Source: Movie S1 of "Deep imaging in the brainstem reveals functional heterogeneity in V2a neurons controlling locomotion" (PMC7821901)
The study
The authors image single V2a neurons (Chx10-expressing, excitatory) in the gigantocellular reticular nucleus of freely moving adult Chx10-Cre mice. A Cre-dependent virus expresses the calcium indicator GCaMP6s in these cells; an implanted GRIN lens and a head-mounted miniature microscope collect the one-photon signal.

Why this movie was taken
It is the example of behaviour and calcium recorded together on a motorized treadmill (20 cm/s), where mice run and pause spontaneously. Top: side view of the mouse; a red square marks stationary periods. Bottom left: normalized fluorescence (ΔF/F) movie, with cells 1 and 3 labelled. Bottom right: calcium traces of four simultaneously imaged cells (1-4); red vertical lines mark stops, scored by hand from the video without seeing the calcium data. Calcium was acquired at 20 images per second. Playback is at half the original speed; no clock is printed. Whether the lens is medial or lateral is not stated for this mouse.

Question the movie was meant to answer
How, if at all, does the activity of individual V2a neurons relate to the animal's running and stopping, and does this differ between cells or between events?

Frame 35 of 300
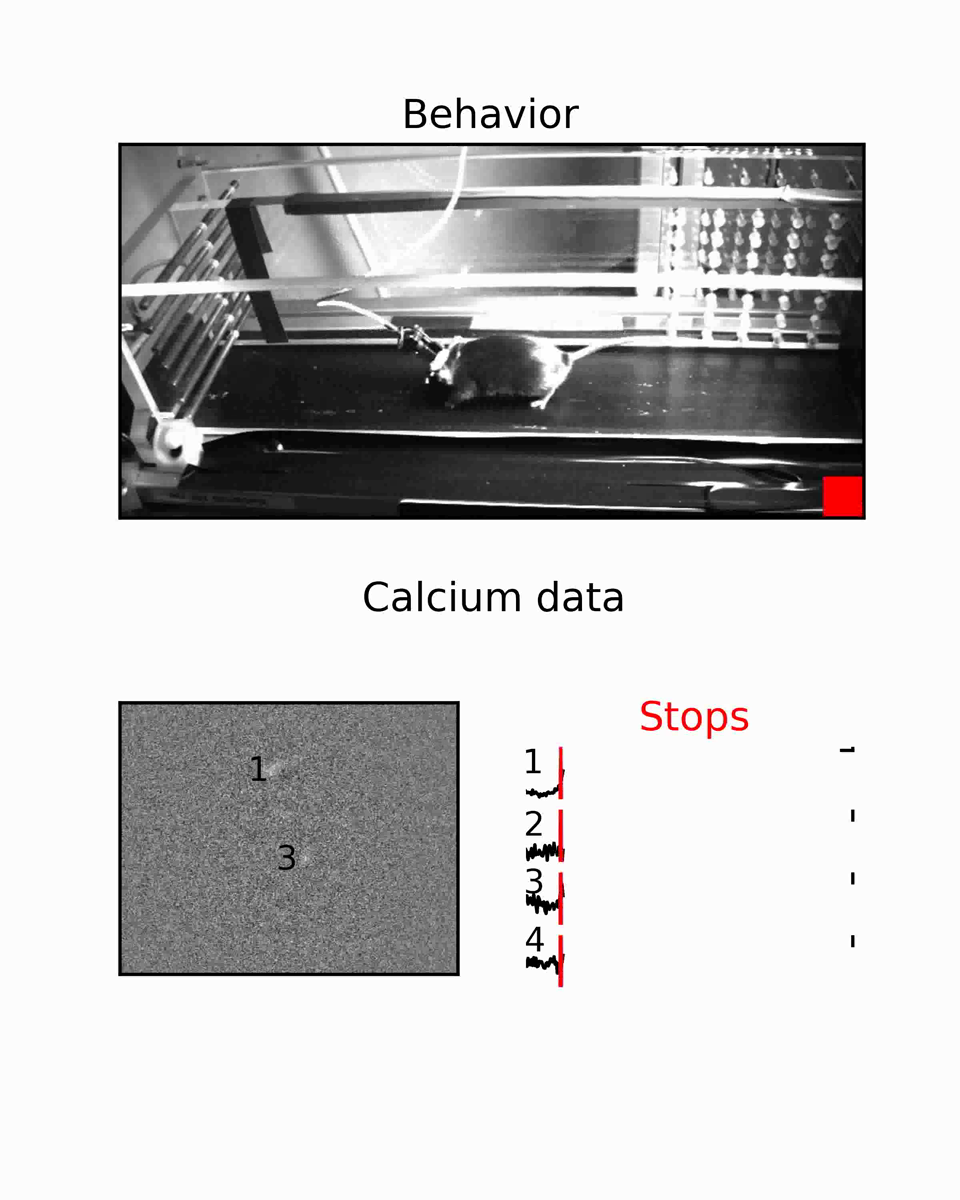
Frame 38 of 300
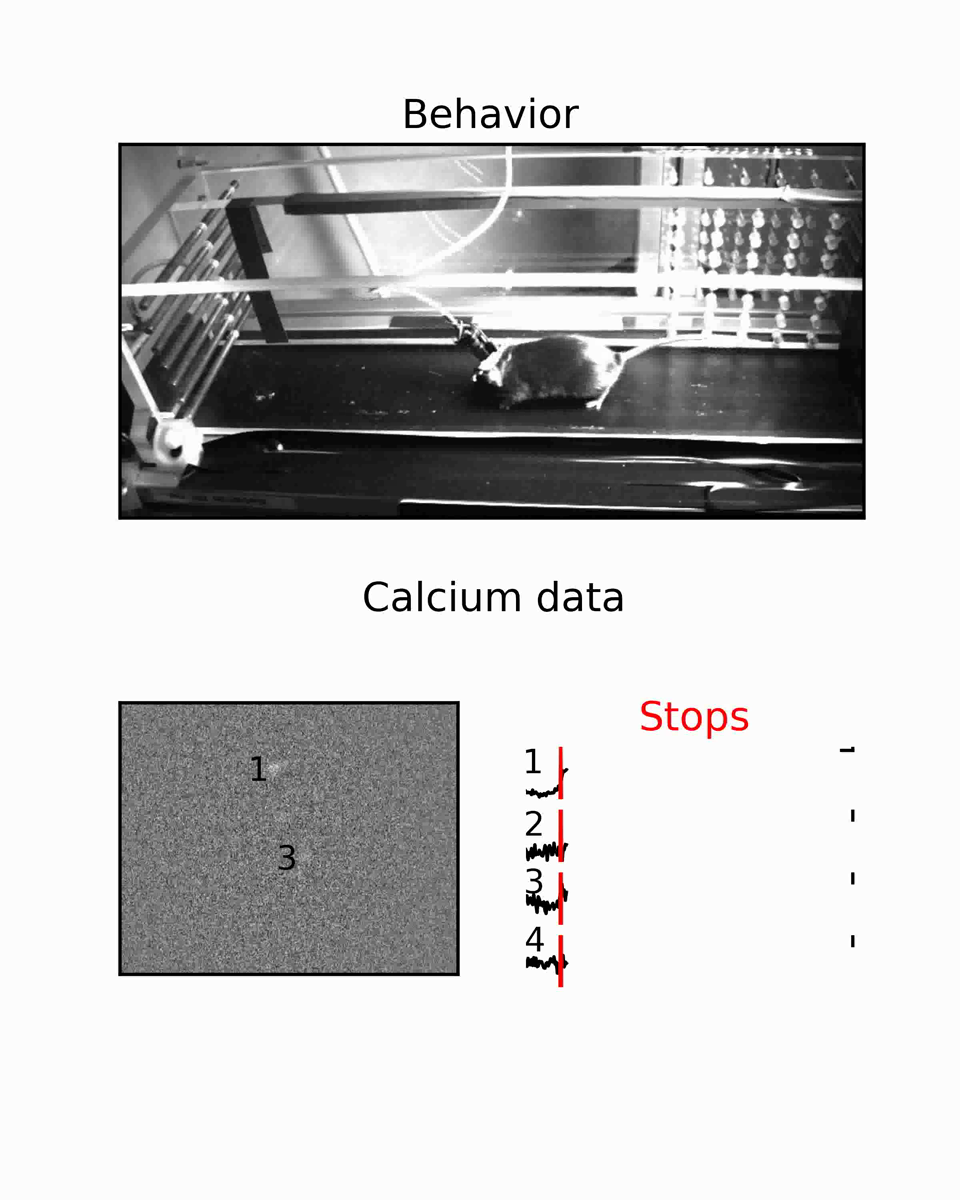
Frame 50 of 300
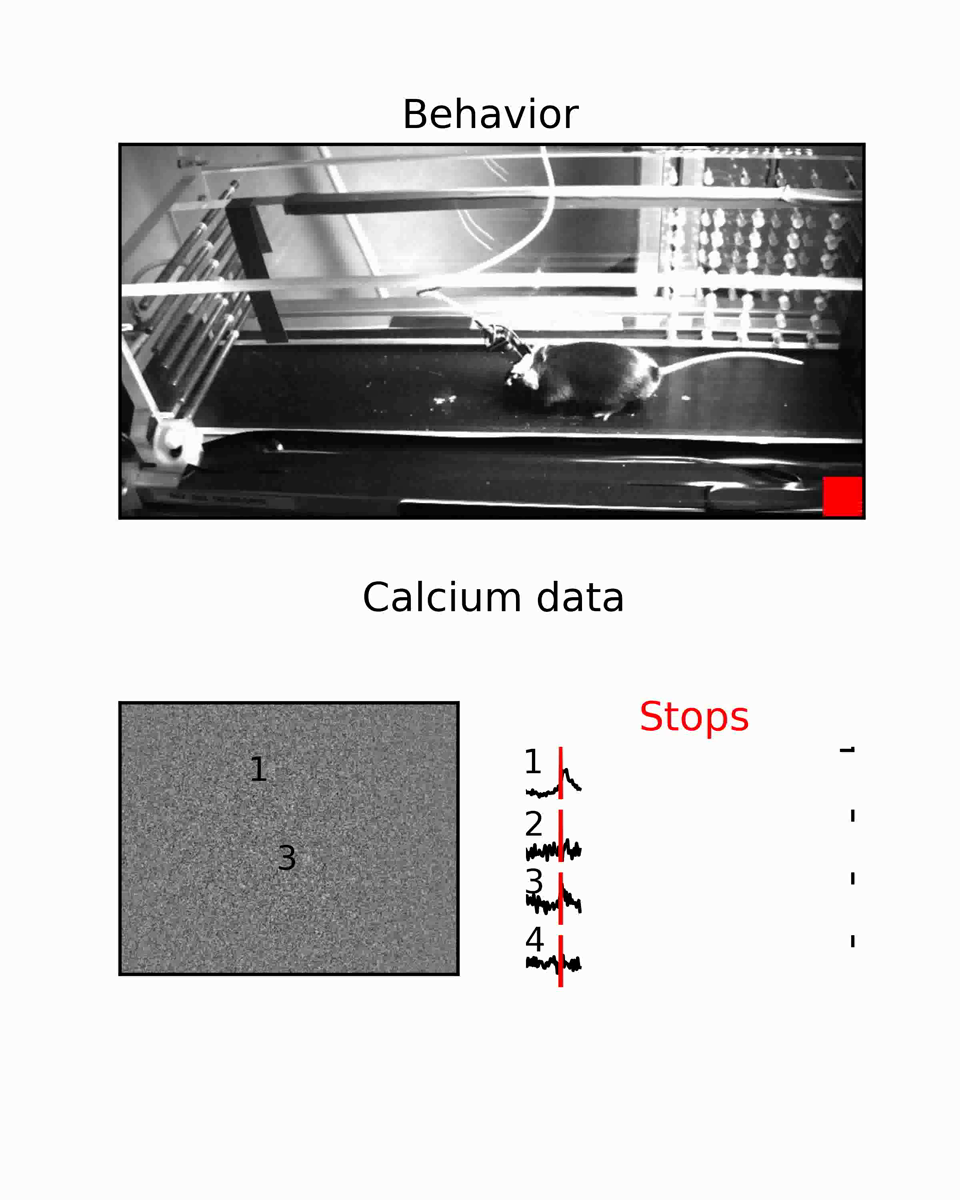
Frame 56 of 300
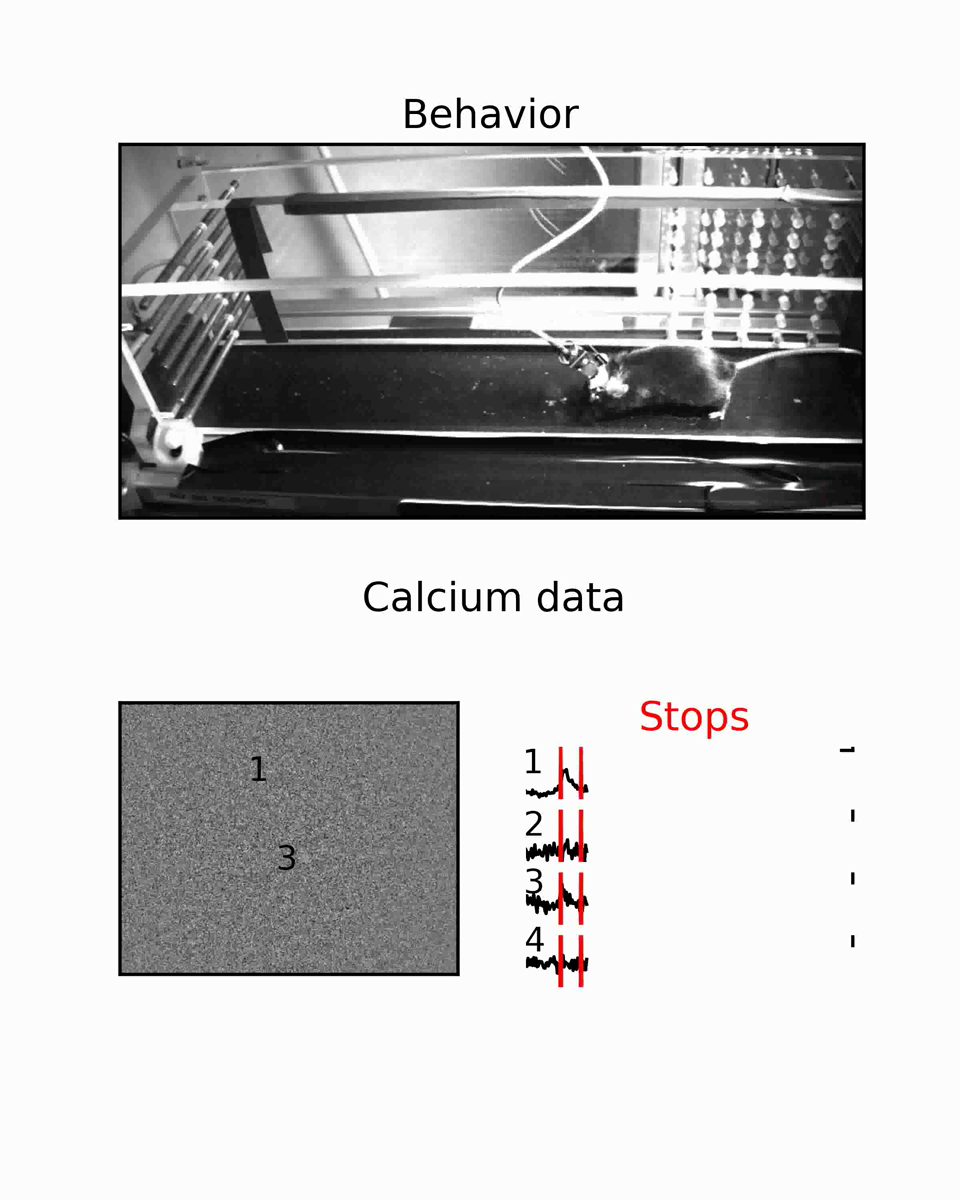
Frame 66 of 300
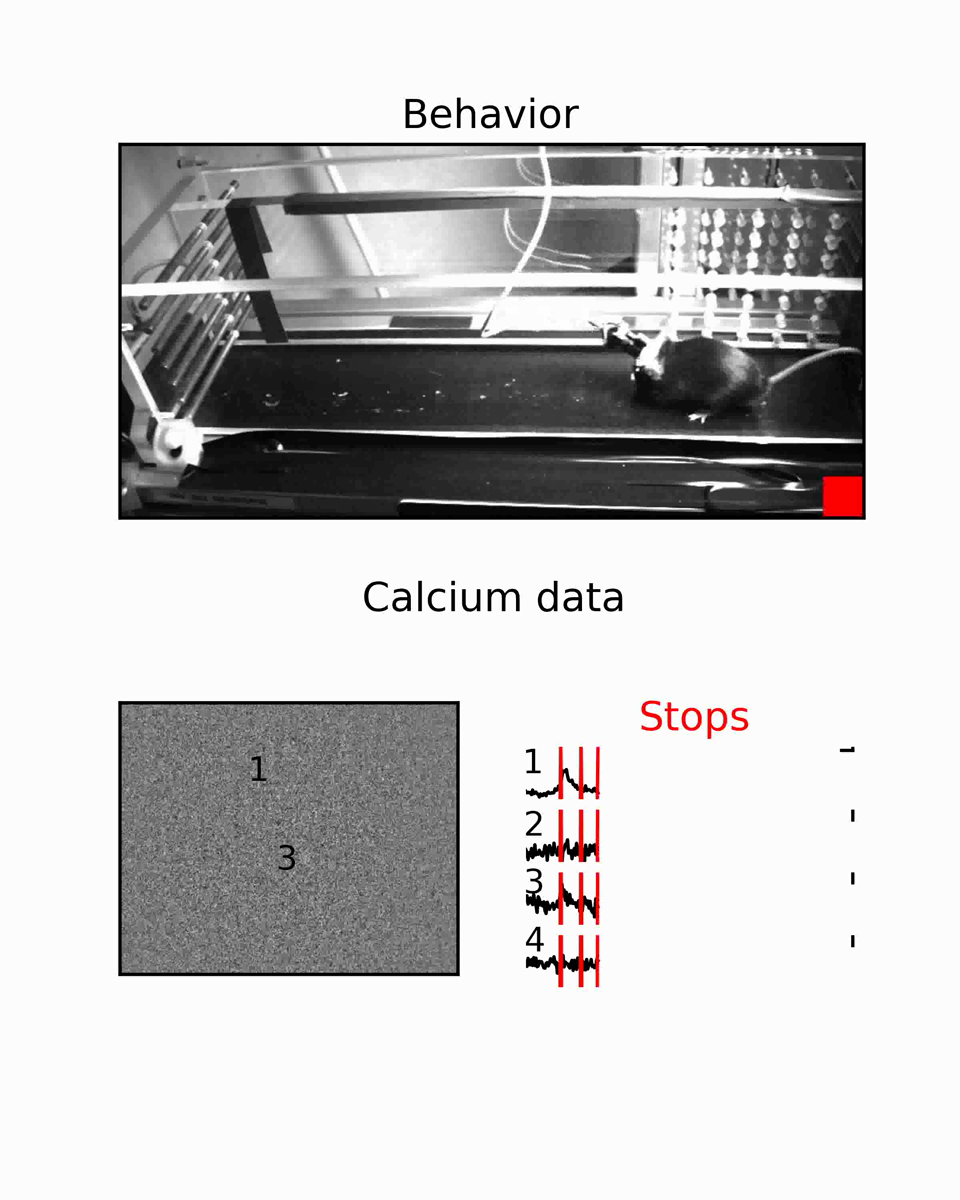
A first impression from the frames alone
One V2a neuron is selective for halting, but its recruitment is graded and sometimes fails. Seen: cell 1 rises at stops 1, 4, 5, 6 and 7, shows no clear rise at stops 2 and 3, and stays near baseline in vigorous running. Peak sizes span about fivefold (strongest near frame 197). Known: driving many of these neurons together halts locomotion. Inference: a spontaneous halt does not need a full burst from every stop-related cell. The stop signal may be a population code in which each cell takes part with some probability and strength.

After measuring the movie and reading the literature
One stopping-related brainstem cell fires at some stops
One mouse brainstem neuron brightens clearly at four of seven stops, weakly at one and not at two, a stretch of data the source paper already plots and a pattern it already reports.

Not shown first: this clip cannot test whether the cell is selective for halting, whether it causes the halt, or whether stops are coded by a population. It holds one good cell and seven stops. One of my two rotation tests also came out against stop-locking (p = 0.38; the other p = 0.023).

What is seen. V2a neurons of the gigantocellular nucleus halt locomotion when driven together. Cell 1, measured in the image panel, rises by 10.9, -2.3, -0.1, 3.4, 5.5, 21.2 and 7.3 baseline SD at the seven scored stops, against control patches that never exceed 3.0. That is four clear responses, one weak and two absent. Stop 2 sits on the tail of stop 1, so it is a poor example of failure.

Why the size varies is open. The red squares last five frames every time, so I measured how long the mouse rode the belt. Total drift time tracks response size (rho 0.76-0.82, p 0.024-0.046), but contiguous drift does so less surely, and without stop 6 nothing is significant. Time since the previous stop is an equally good, confounded predictor. At stop 6 the rise begins six frames after the flag, at stop 1 one frame before; the paper says its timing cannot order the two.

Movie S2 repeats the pattern: the brightest cell responds at four of seven open-field stops. It is probably the same mouse, so it is not an independent animal. There all five active sites lack a clear rise at stops 3 and 7, and one of five responds at stop 4. Shared misses are a lead only: crosstalk was not removed, and in S1 a site near label 3 stays at control level while cell 1 fires.

None of the main finding is new. Fig. 1D appears to plot this same stretch of four traces, from a field matching mouse 1 in fig. S1, with a lateral lens (my inference). Fig. S3 apparently shows this cell's single trials, significant against shuffled stops but mostly near zero. The abstract reports low reliability. The Results cite this movie for transients at only a fraction of stops, give activation probability below 50% in about 90% of stop-excited cells, and call the code distributed; Fig. 2H plots it. The first reader's observation is right for one cell, and its inference is the authors' own. What the paper does not seem to test, stop size against the same stop's length and shared failure between cells, is too thinly supported here to count as a finding.

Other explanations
(1) Amplitude follows how long the mouse rides the belt. About 35% as a contributor. Tested: time in belt-like drift within the window versus peak, rho 0.76-0.82, p 0.024-0.046 over five speed thresholds, but longest contiguous drift gives rho 0.65-0.77, p 0.04-0.11, and without stop 6 none is significant (rho 0.44-0.71, p 0.12-0.38). Ten uncorrected variants, n = 7. Stops 1 and 7 have similar durations but different peaks.
(2) Stops 2 and 3 come 18 and 15 frames after the previous flag: same halting episode, adaptation or masking. Interval versus peak rho 0.79, p = 0.04, confounded by truncated windows and the unknown interval before stop 1. About 35%.
(3) Motion artefact: flat control patches and field; under 5%.
(4) Posture or passive transport drives the cell: onset 6 frames after the flag at stop 6 fits, -1 frame at stop 1 does not. Not excluded; the paper says its timing cannot order activity and stop.
(5) Mis-scored or partial stops 2 and 3: the mouse reaches near-belt speed for about 4-8 frames at each, so less likely, not excluded without limb tracking.

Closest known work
PMC7821901 (source, opened and read): same observation, same inference, same recording, and larger numbers (39 cells in six mice for activation probability). Left as new: nothing in the main finding. PMC11001584 (opened at stop passages): Chx10 Gi calcium related to turning; did not relate population activity to stops. PMC10471498 and PMC6502437 (search openings only): stimulation of pedunculopontine Chx10 or glutamatergic Gi neurons, no single-cell stop probability in what I read.

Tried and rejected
Drawn-trace amplitudes in S1 (label, red-line and scale-bar contamination); centroid tracking (jumps); red-square length as duration (constant); repeated frames (none); maximum-in-window rotation test (p = 0.38); duration-amplitude correlation (depends on definition and on stop 6). Frames 239-241 show brief belt-like drift with no scored stop, and cell 1 has no z > 4 there. My first report said cells 1 and 2 of S2 both miss stop 4; ROI measurement shows a small cell-2 rise of 3.5 SD there, so that is withdrawn.

